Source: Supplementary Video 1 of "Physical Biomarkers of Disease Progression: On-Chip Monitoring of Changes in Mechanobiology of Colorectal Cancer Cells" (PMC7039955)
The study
The authors pass suspended single cells through a PDMS cross-slot device, where opposing inlet channels meet perpendicular outlet channels at a stagnation point. They film cell shape at high speed and compare three human colorectal cancer lines (SW480, HT29, SW620) and leukaemia HL60 cells.

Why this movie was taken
Videos 1-3 are example events for the three colorectal lines. Video 1 is probably SW480, the first listed, but neither caption nor frames confirm this. Single-panel, label-free bright-field view of the junction (top) and one long channel running down. In the paper's schematic, inlets are horizontal and outlets vertical. Conditions are probably those of the accompanying traces: 5 µl/min in PBS with methyl cellulose (about 33 cP, shear-dominant flow). No drug treatment is described. Channels at the junction are 35 µm wide and 25 µm high. No clock or scale bar is visible; the paper gives 7,500-260,000 frames per second overall, not this movie's rate.

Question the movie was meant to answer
Does a cell's shape change as it travels through the junction and along the outlet channel, and if so, where and how?

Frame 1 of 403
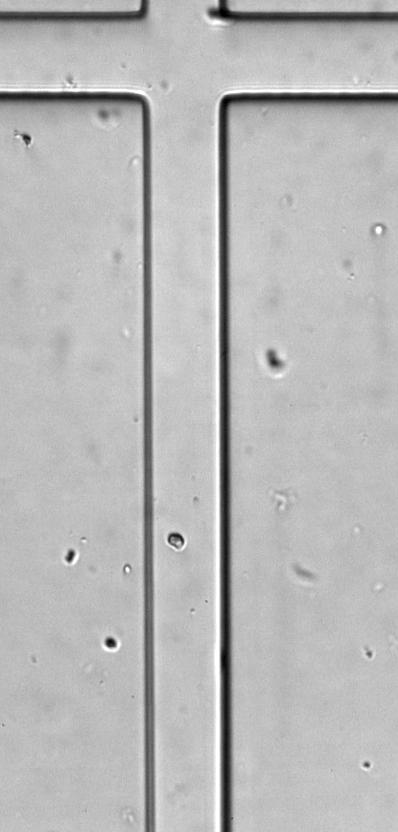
The system is a single colorectal cancer cell, probably SW480, detached from its neighbours and carried in viscous fluid. In suspension such a cell rounds up because its actomyosin cortex, a thin contractile shell under the membrane, holds it under tension. The cytoplasm and other cytoskeletal filaments resist deformation too, and the large nucleus is usually the stiffest part.

Two opposing streams meet at the junction and leave through the perpendicular outlets. A cell arriving there should slow near the stagnation point, be squeezed along the inlet axis and be drawn out along the outlet axis. Farther down the outlet, fluid moves fastest at the centre and slowest at the walls, so shear continues to load the cell surface. Transit probably takes milliseconds, too fast for gene expression or much cytoskeletal remodelling, so any shape change should mainly report passive viscoelasticity: how far the cell yields and how quickly it recovers.

At present no cell is evidently under load: the junction and upper outlet hold no recognisable cell. The small refractile body farther down the outlet spans only about a quarter of the channel width, roughly 8 µm, small for these cells. It resembles specks outside the channels and is probably debris, though one frame cannot show whether it moves.

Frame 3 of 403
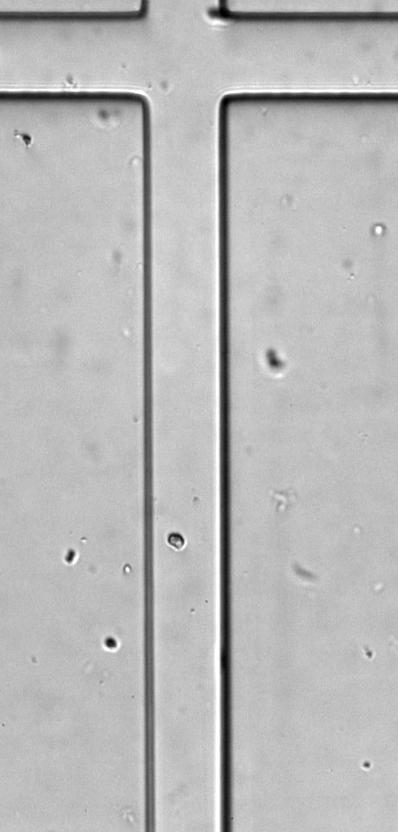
No cell has yet entered the junction or the visible outlet, so neither compression at the stagnation point nor shear along the channel is acting on a cell we can measure. The flow is nevertheless running: over these frames tiny, faint specks drift down the outlet, some at about 3-4 µm per frame and others at about 6-7 µm per frame. Such a spread would fit particles at different depths or distances from the wall, where viscous drag slows the fluid.

The small refractile body in the outlet keeps the same position, orientation and outline while these specks pass down the channel, as do the marks outside the channels. A body suspended in this stream should have moved by several micrometres, so it is almost certainly debris stuck to a channel surface or lying outside the flow. Its unchanged shape should not be read as a cell resisting deformation.

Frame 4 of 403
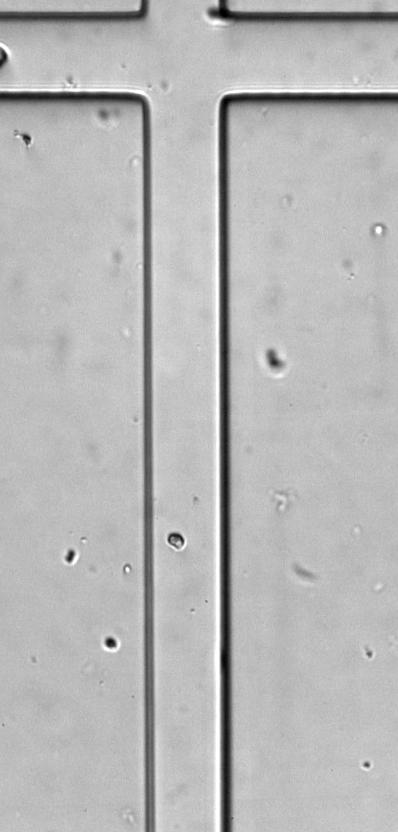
The first candidate cell is now entering the inlet on its way to the junction, carried by the fluid rather than moving under its own power. Only its curved leading edge is in view, near the inlet midline, where nothing was visible one frame earlier. The exposed part is about 12 µm across, and its curvature suggests a body of roughly 14 µm, plausible for a rounded colorectal cancer cell. With most of it still out of view, neither its identity nor its resting shape is certain.

A midline position matters because shear is weakest there, so cortical tension probably still holds the cell close to round. It also puts the cell on course to pass near the stagnation point, where compression should be strongest.

The leading edge came in by at least about 4 µm in one frame, so the flow carries objects several micrometres per frame. The small body in the outlet has still not moved, which makes stuck debris the much stronger reading.

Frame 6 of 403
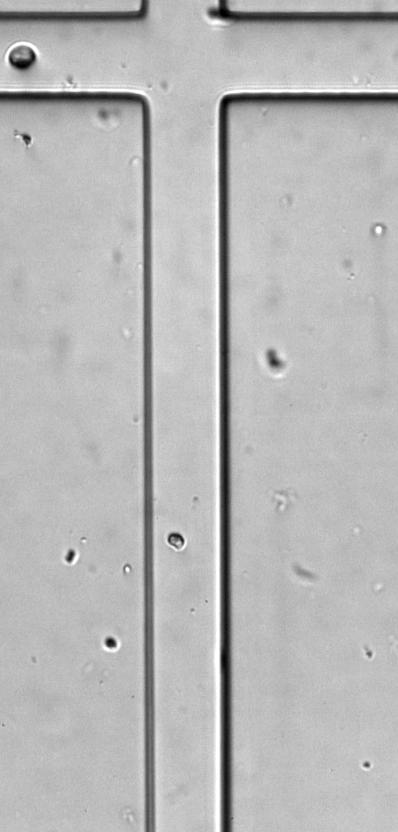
The incoming body is now fully in view and is clearly one suspended cell, with a smooth, sharply refractile margin and no obvious blebs or attached neighbour, so its membrane and cortex are probably intact. It measures about 12.5 µm along the channel and 11 µm across, a little smaller than its leading edge suggested. This slight lengthening along the flow could be mild shear deformation in the inlet, but natural variation in cell shape, or the uneven bright halo at its edge, could give the same difference.

The fluid carries the cell along the inlet midline by about 7 µm per frame, with no slowing yet. Its centre is still about 75-80 µm from the middle of the junction, so the opposing stream has probably not begun to compress it. This near-round outline is therefore a useful pre-junction reference, though not a truly unstressed shape.

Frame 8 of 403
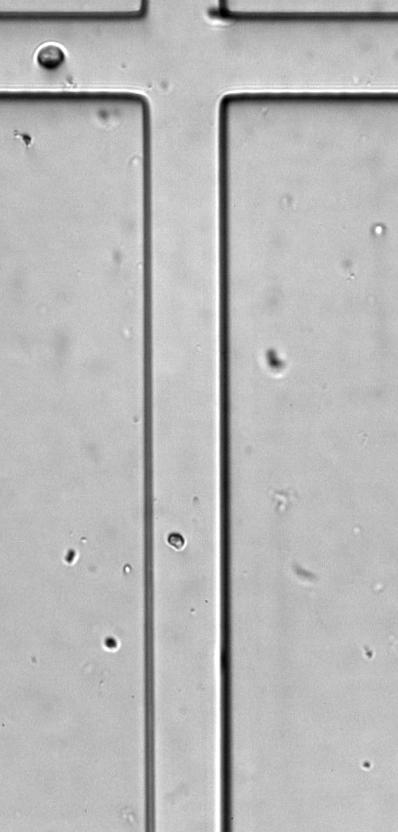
The cell is still coasting through the straight inlet, where a steady load leaves its shape steady too. It has moved about 13 µm along the midline over two frames, an even 6-7 µm per frame, and its outline stays at roughly 12.5 by 11 µm, about 14% longer along the flow. That lengthening is larger than the frame-to-frame scatter of the outline but has not grown, so it is either the cell's own shape or a balance already reached between weak inlet shear and the resistance of cortex and cytoplasm. One cell in one channel cannot separate the two.

The cell's centre is now about 60-65 µm from the middle of the junction, nearly two channel widths. Opposing flow in such a device usually acts mainly within about one channel width, which fits the absence of slowing or flattening.

If the flow is near 5 µl/min, this speed implies very roughly 30-140 µs per frame. The approach would then take a few milliseconds at most, supporting passive mechanics over active cytoskeletal remodelling.

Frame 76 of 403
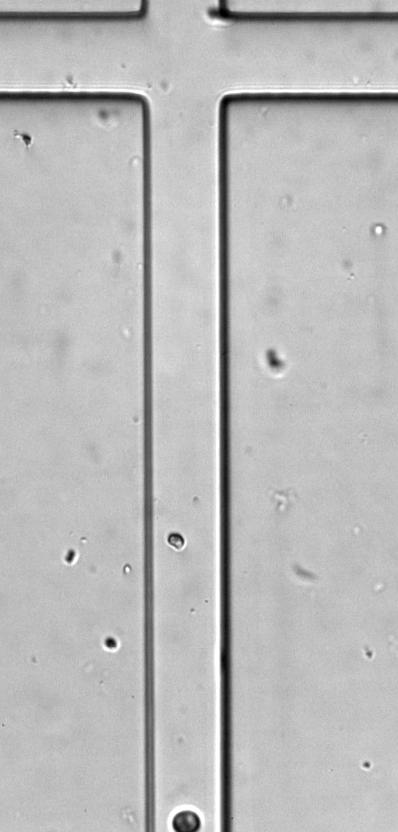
The first cell has been slowed and briefly reshaped by the opposing stream, and it now leaves down the outlet close to round. It begins to slow about half a channel width before the junction corner-to-corner region's centre, falls from 7 to about 1 µm per frame near the stagnation point (around frames 20-22), turns into the outlet and is back to 7 µm per frame by about frame 32.

Its shape follows with a lag. The 14% lengthening along the inlet disappears as the cell crosses, and length and width become nearly equal around frames 26-31, about 10-35 µm beyond the centre. That is a swing of about 13% in the ratio of its diameters, compression along the inlet axis and stretch along the outlet axis. A peak just after the stagnation point, followed by relaxation, is also reported for SW480 and HL60 cells in this kind of device (PMC6428867).

The cell then relaxes within some 8 frames of travel to a steady outline, about 13 µm across the outlet and 12 µm along it. Elastic recoil of cortex and cytoplasm probably drives this. It ends slightly less elongated across the outlet than it began, so a small residual strain or weak outlet shear remains possible. It passes over the stuck body around frames 57-59 without moving it or changing its own path.

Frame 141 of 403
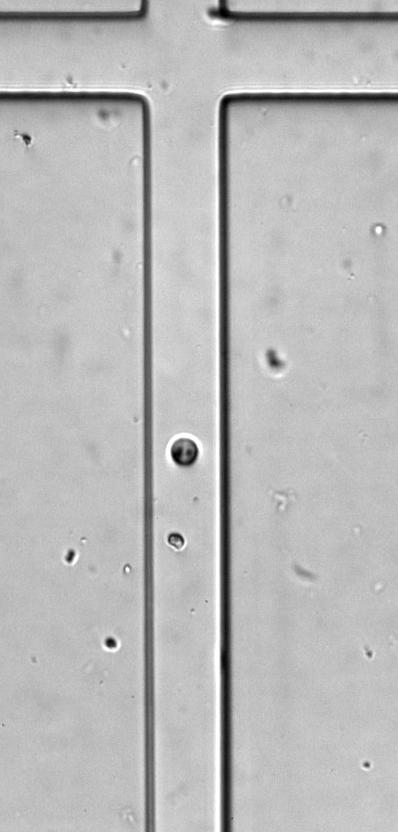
A second suspended cell has now come in by the same inlet, crossed the junction and is being carried down the same outlet. It enters around frame 94-95 at nearly 7 µm per frame, slows to about 1.5 µm per frame near the stagnation point at frame 111, and regains about 7 µm per frame in the outlet by about frame 122.

The junction reshapes it measurably. In the inlet it is almost round, about 13 by 12.7 µm and slightly longer along the flow. By frames 115-119, some 12-32 µm beyond the centre, it is about 13.4 µm along the outlet and 12.2 µm across, roughly 10% longer than wide. Most of that stretch is gone within about 10 frames, falling e-fold in about 6, and by frames 132-141 it holds about 4% longer than wide without a tail or blebs. Recoil of cortex and cytoplasm probably explains the fast part. The small remainder could be steady outlet shear or strain not yet recovered.

Its internal dark patches keep their orientation through the turn and down the outlet, giving no sign of tumbling, as expected where shear is balanced on both sides, although lensing by a round cell could create part of that pattern. Just before this cell arrives, small specks come in from the opposing inlet toward the junction, direct evidence that both streams are feeding it.

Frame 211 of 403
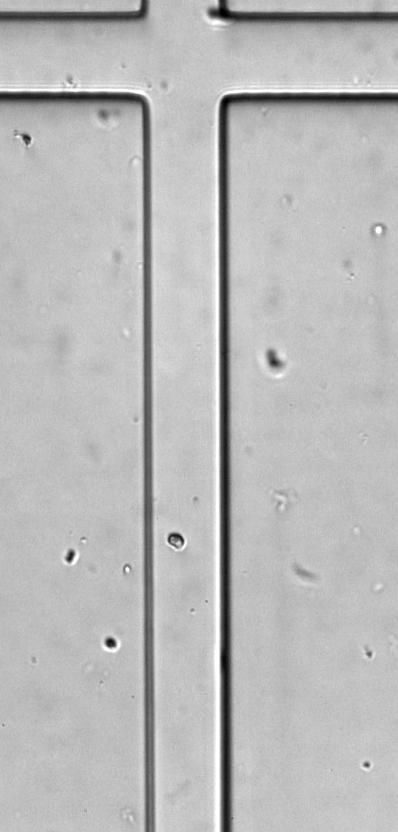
The second cell has been carried out downstream with a steady shape, and no cell is now under load in the junction or the visible outlet. Until it leaves at about frame 167 it keeps an even 7 µm per frame, an outline about 4% longer along the channel than across, and the same orientation of its internal patches. Constant shape over this stretch means that the fast recoil is over and that outlet shear near the midline is too weak, or too well balanced, to deform it further.

Around frames 146-148 the cell passes across the stuck body in this view. Neither is displaced and the cell's outline is the same afterwards, so the body lies at another depth, either on the roof or floor of the 25 µm high channel or outside it, and did not obstruct or deform the cell.

No further cell arrives before frame 211. Faint specks still drift down the outlet midline at 7 µm per frame, so the lull reflects a dilute suspension with chance spacing, not stopped flow. No adhering cell or new fragment remains, giving no sign of sticking or rupture.

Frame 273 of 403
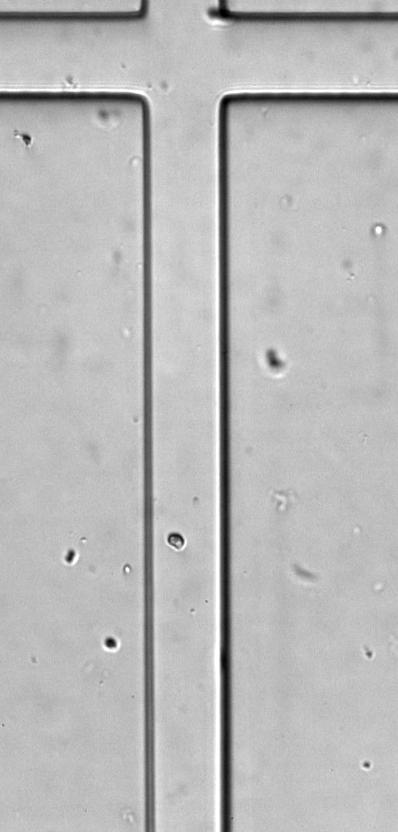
No cell is deformed or carried through the visible junction and outlet over this stretch, so it adds no new mechanical measurement. The flow itself has not stopped: a faint speck comes in by the same inlet as the first two cells around frame 225, slows and turns in the junction, and then drifts down the outlet at about 7 µm per frame, close to the speed of both cells. The cells were therefore moving at about the local fluid speed, carried rather than propelling themselves.

The speck takes the same inlet and the same outlet as the cells did, although it travels a little to one side of the inlet midline. This suggests that the route out is set by where the fluid divides in the junction, not by anything particular to a cell.

The lull fits chance spacing in a dilute suspension. No cell or fragment has newly lodged at the junction or in the outlet, so there is still no sign of adhesion or rupture.

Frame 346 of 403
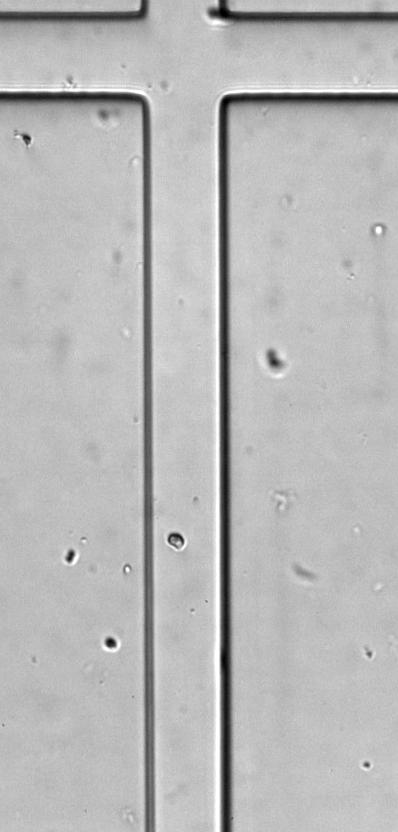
A third cell has crossed the junction, this time arriving by the opposing inlet and draining into the opposite outlet. It enters around frame 284 at nearly 7 µm per frame, slows to about 1.4 µm per frame near frames 302-303, then speeds up and leaves through the short visible part of that outlet by about frame 310. It is a little smaller than the first two, about 11.5-12 µm across.

The load reshapes it as it turns. It goes from about 4% longer along the inlet to about 9% longer along the outlet by frames 304-308, compression along one axis and stretch along the other. The stretch is still present when the cell leaves, so its recovery cannot be followed. Its margin stays smooth, without blebs, so cortex and membrane are probably intact.

After it has gone, a speck 2-3 µm across comes from the first inlet and drifts down the long outlet near its midline at an even 7 µm per frame. It is far too small to be an intact colorectal cancer cell and could be a membrane fragment or non-cellular debris, so it is not evidence of rupture. Its steady pace suggests that acceleration out of the junction is finished by about two channel widths downstream, where a cell should face shear more than continued stretching.

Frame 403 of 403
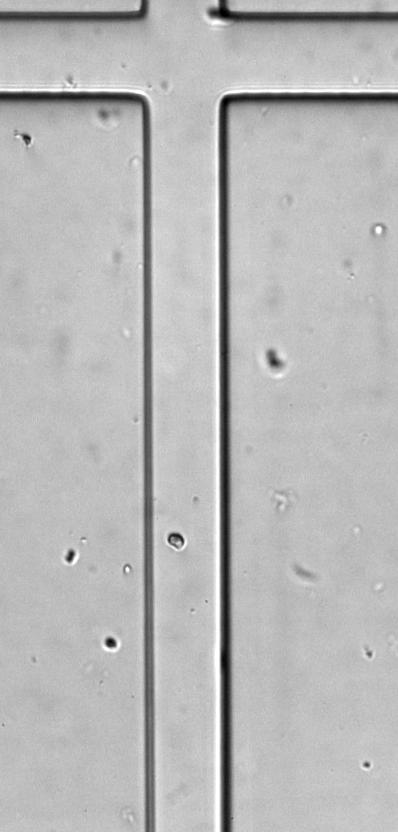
A fourth cell, clearly the largest of the four at about 17 µm, has come in by the opposing inlet and been drained into the opposite outlet. It enters around frame 372 and moves at about 6.3 µm per frame, slightly slower than the smaller cells, as expected for a body that reaches farther into the slow fluid near the walls. It slows to about 1.3 µm per frame near frames 392-393, speeds up again past the stagnation point and has left the field by frame 403.

Its shape changes in step. It arrives about 8% longer along the inlet, becomes round around frame 391 and is about 6-7% longer along the outlet by frames 397-398, a swing of about 15% in the ratio of its diameters. From frame 393 to 398 its distance from the centre along the outlet grows about threefold, so freely deforming fluid there would lengthen by a similar factor, whereas the cell lengthens by only a few per cent. Cortex, cytoplasm and nucleus therefore probably resist most of this brief stretch. Its margin shows no blebs, but recovery downstream cannot be followed because this outlet is cut off.

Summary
Four suspended colorectal cancer cells ride a viscous stream into opposing flow and leave through perpendicular outlets. The line is probably SW480 by video order only: three of the four are about 11.5-13 µm, below the 15 µm mean reported for SW480 in this kind of device (PMC6428867). The first two cells (frames 4-77 and 94-167) enter by one inlet and leave down the long outlet. The third (284-310) and fourth (372-402) enter by the opposing inlet and leave by the opposite outlet.

Each cell slows from about 6-7 to 1-1.6 µm per frame near the stagnation point and speeds up again. Each one's long axis shifts from the inlet direction toward the outlet direction, and the first two relax quickly afterwards. Cortex, cytoplasm and nucleus together probably set how far and how fast. Small specks drift along the channels through the empty stretches, so the flow keeps running. No cell shows blebbing, sticking or rupture. At the likely flow rate the movie lasts perhaps 15-60 ms, so passive mechanics should dominate over active remodelling.

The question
Yes, the shape changes, by a small amount and mainly at the junction. All four cells arrive slightly longer along the inlet, by 3-14%. Their strain along the outlet axis, (height − width)/(height + width), then rises by about 0.06-0.07 as they cross, against a scatter of 0.003-0.005. Cells two, three and four become roughly 6-10% longer along the outlet, while the first only becomes round, because it began the most elongated.

For the first two cells the peak comes after the stagnation point, about 10-35 µm into the outlet, and decays e-fold in about 6-8 frames, roughly a millisecond if filmed near the 7,000 frames per second reported for this flow (PMC6428867). Beyond about 140 µm their shape is steady, about 0.03 above the inlet strain. That could be steady shear in each channel or incomplete recovery. Recovery of the other two is out of view. Absolute roundness is less certain than these changes, because the halo around each cell is uneven.

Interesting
1. The last cell measures about 17 µm, against about 11.5-13 µm for the others. If round, that is roughly 2.4-3.3 times the volume, more than a single cell-cycle doubling easily explains, so natural size spread or extra chromosome sets may add to it. Its strain change is nevertheless similar. Sorting by DNA content before filming, then comparing strain at matched size, would test whether size and stiffness are linked.

2. Route follows inlet: both cells from one inlet take the long outlet and both from the other take the opposite one, although all arrive within about 1 µm of the midline. They linger a similar 8-10 frames. A slightly tilted dividing line, from unequal outlet pressures or small offsets, could do this. Tracer beads seeded in each inlet would map it.

3. Cells stay near the midline, and the second shows no visible tumbling. Cell deformability or elasticity of the methyl cellulose could centre them, or they may simply have entered there. Confidence is low with so few cells. Rigid beads and actin-disrupted cells, each run in methyl cellulose and in a Newtonian fluid of equal viscosity, would distinguish these explanations.

